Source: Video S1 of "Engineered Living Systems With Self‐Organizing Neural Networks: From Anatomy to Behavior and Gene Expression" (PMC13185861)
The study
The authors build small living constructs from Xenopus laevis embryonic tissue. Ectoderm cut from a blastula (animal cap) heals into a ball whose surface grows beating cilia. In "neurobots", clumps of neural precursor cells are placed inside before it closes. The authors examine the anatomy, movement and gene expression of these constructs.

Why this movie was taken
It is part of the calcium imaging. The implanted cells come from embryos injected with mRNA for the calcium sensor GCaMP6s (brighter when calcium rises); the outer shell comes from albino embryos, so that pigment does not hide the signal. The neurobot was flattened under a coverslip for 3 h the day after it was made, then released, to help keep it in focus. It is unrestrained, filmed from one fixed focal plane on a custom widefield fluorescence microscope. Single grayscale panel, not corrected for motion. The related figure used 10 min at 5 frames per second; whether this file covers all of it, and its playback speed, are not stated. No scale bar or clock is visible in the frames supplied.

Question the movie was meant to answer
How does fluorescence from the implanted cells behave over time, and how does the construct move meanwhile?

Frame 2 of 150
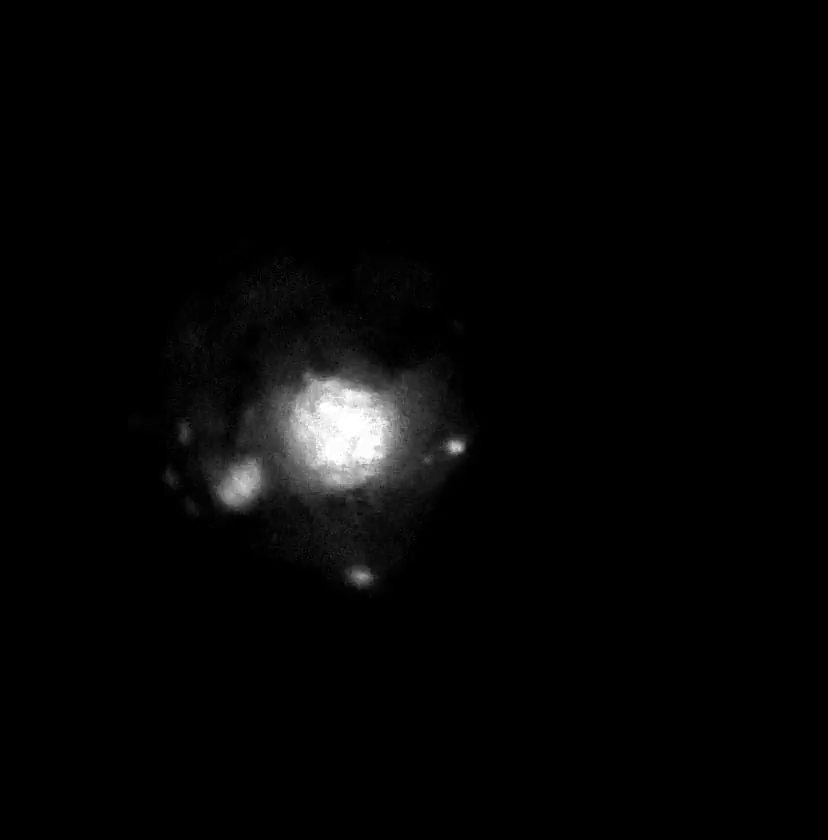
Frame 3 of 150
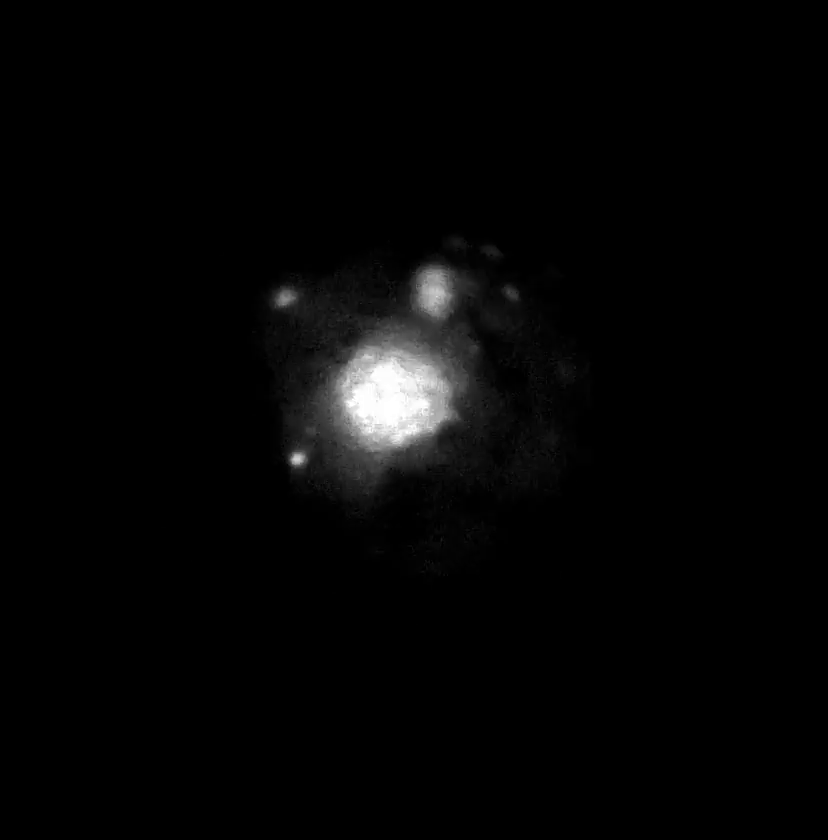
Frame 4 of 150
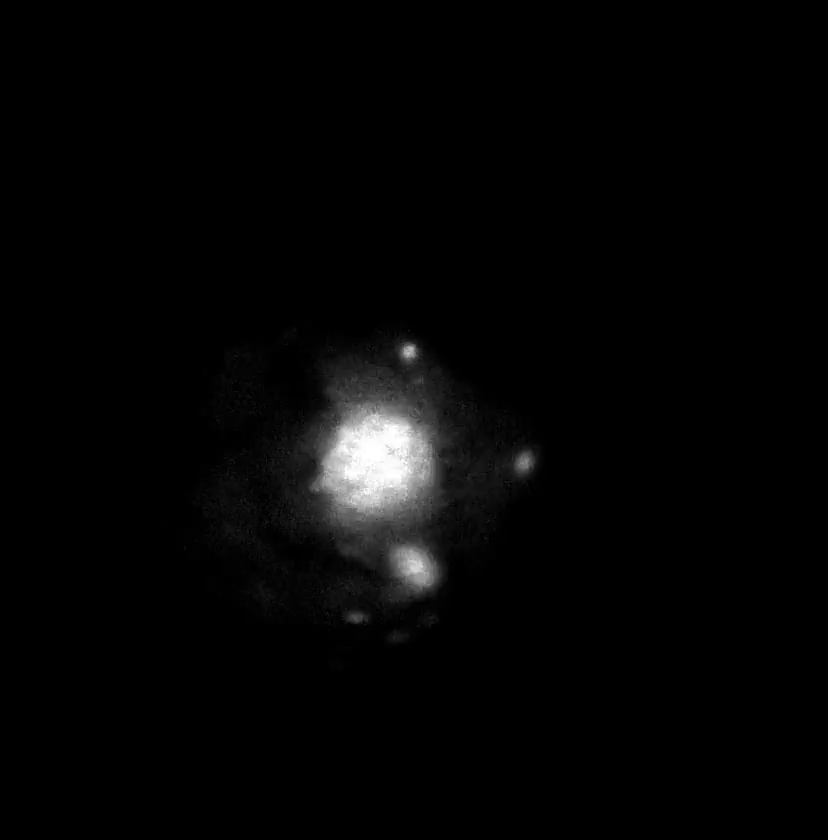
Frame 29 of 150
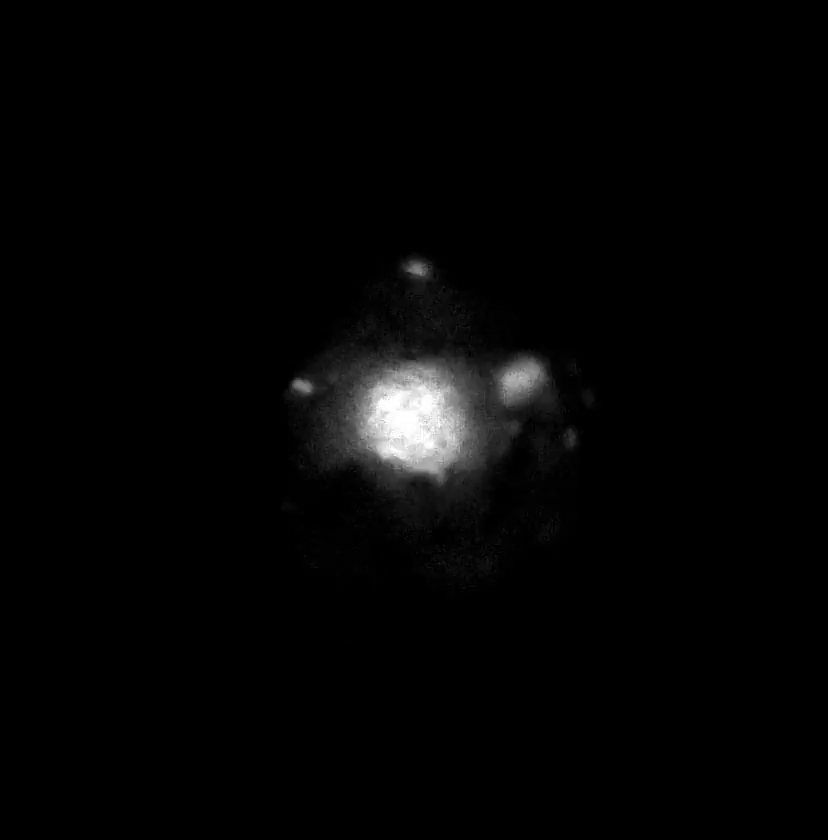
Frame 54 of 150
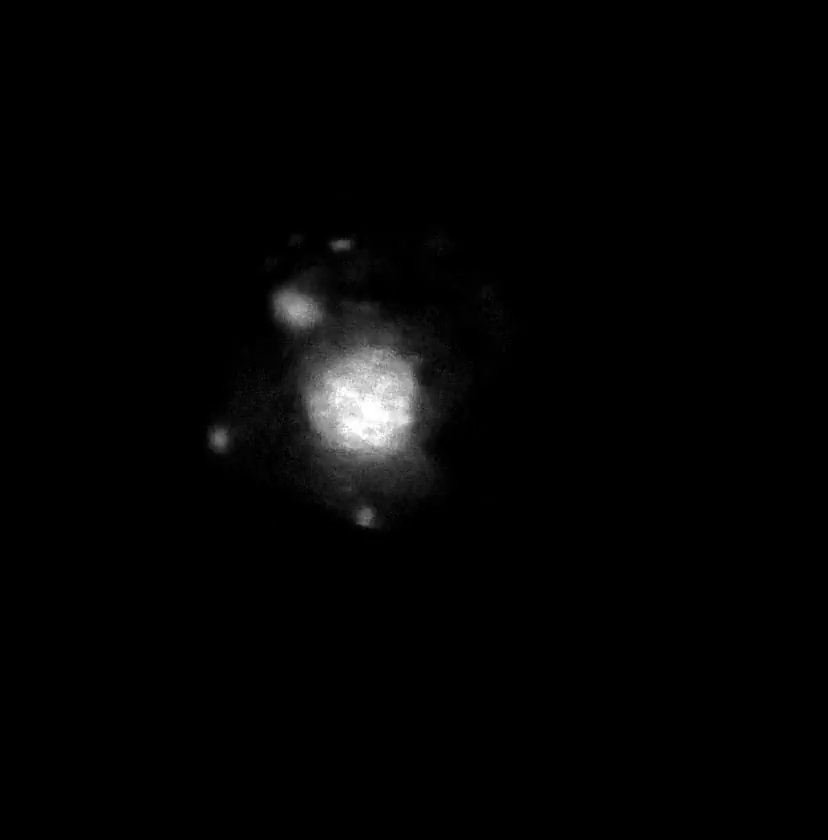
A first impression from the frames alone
Two separated implanted cells flare in the same frame. At frame 52 both cells are several times brighter than before, then decay over a few frames; in frame 54 the inner one is nearly gone while the outer is still raised. They are well separated and lie on nearly the same radius from the core. The cluster, the two distant isolated cells and the outer cell's neighbours stay level, which argues against tilt or a lamp change. Inference: coupling through gap junctions, a diffusible signal, a process linking them, or a shared mechanical trigger. One coincidence among several flares may also be chance.

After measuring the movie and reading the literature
Two separated implanted spots flash together once
Inside one tiny living construct made of frog embryo tissue, two implanted cell-sized spots about 0.23 mm apart lit up in the same movie frame (about four seconds) once, an event the authors already plotted and said could be chance.

The cause of the shared flash cannot be settled here. The coincidence test the first reader asked for, run at 4 s sampling, does not show coupling: across all large flares there are 2 same-frame matches where 0.52 are expected (p=0.08), and p=0.47 if one frame of slack is allowed. Onset order at 5 frames per second, blockers and other constructs are not available.

The flash itself is real: one event, in one construct. With all 150 frames registered to the rotating body, the outer spot rises at frame 52 from 39 to 170 grey levels above background and the inner from about 22 to 116. Both fade over two to four frames, the inner faster. Neither is clipped, and no other spot brightens. The cluster is not level as first claimed: it is raised at frames 50-51 and falls at 52. The authors' motion-corrected Video S2 shows the same event, but it is the same recording, not a repeat. No independent calcium movie exists among the three others.

The inner spot is not the one that flickers at frames 24-47; two lie side by side about 20 pixels apart. The inner spot flares once, with its partner; the outer one flares in three epochs, once with its partner. That pair alone gives p=0.02, but it was selected because it coincided. Calcium is the natural reading of such a brief local flare, yet there is no reference channel, and each spot may hold more than one cell.

The paper already reports this. Figure 4a circles the two spots in pink and red; Figure 4c marks their shared peak near 200 s with an arrowhead; the text offers connectivity or chance. Synchronised calcium activity in young neural networks, and a role for gap junctions, is known from human stem-cell cultures.

What is left is small. The unlabelled spot beside the pink one flares at frame 83, as the core begins its larger, slower event. That is 1 of 4 flares of the spot and 1 of 3 core events, p=0.08, or 0.23 with a frame of slack; the automatic detector dated the core onset one frame later. It is a lead for the full-rate recording, not a finding. My reading (inference): chance about 60%, some coupling or common trigger about 37%, optical artefact about 3%.

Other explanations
1) Focus or tilt, about 2%: against, references do not brighten and the two spots decay at different rates; for, the cluster changed at 50-52. 2) Lamp, compression or spliced frames, under 1%: no global rise, no repeated frames, flare lasts several frames at rotating positions. 3) Scattered or doubled image of one source, under 1%: spots 67 px apart, dark gap, different decays. 4) Neurite or synapse, about 13%: the paper shows processes and synapsin in other neurobots; none is visible here. 5) Gap junctions or diffusible signal, about 13%: X, lying between, does not brighten, weakly against; 4 s sampling could miss a wave. 6) Shared mechanical trigger, about 11%: rotation 139.0 then 137.4 degrees per frame around 52 with nothing unusual, weakly against; local strain was not measured.

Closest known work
PMC13185861 (opened; source paper): same spots, same event, same two explanations; no coincidence test found. What is left as new here is only the shift test and the unplotted spot N. PMC5845705 (opened, keyword passages): synchronous calcium activity in human stem-cell-derived networks with gap-junction and GABA blockers; dense cultures with pharmacology, not a motile construct. PMC6739638 (opened, keyword passages): early organoid-derived cultures show mostly individual transients with small synchronised groups; different species and preparation. PMC13183324 (not opened; title and abstract opening): calcium imaging did not reveal electrically coupled neurons in Xenopus tadpoles. PMC6515432 (not opened): calcium spiking in Xenopus neural cells in culture.

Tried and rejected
Focus, lamp, clipping, repeated frames, doubled image, and identity with the frame 24-47 spot were checked and rejected. A short list of the largest flares gave p=0.006 (0.08 at +-1 frame); rejected because it left out smaller core, cluster and N events; the full list gives p=0.08 and 0.47. The automatic list gave 1 coincidence, p=0.10 (0.30 at +-1 frame); the five plotted regions, read from Fig. 4c, gave p=0.02 (0.17 at +-1), and one of those two matches is between neighbouring core regions that share light. N at 35 and the core at 37 are two frames apart, no match. Event lists were partly picked by eye, so p values are rough.

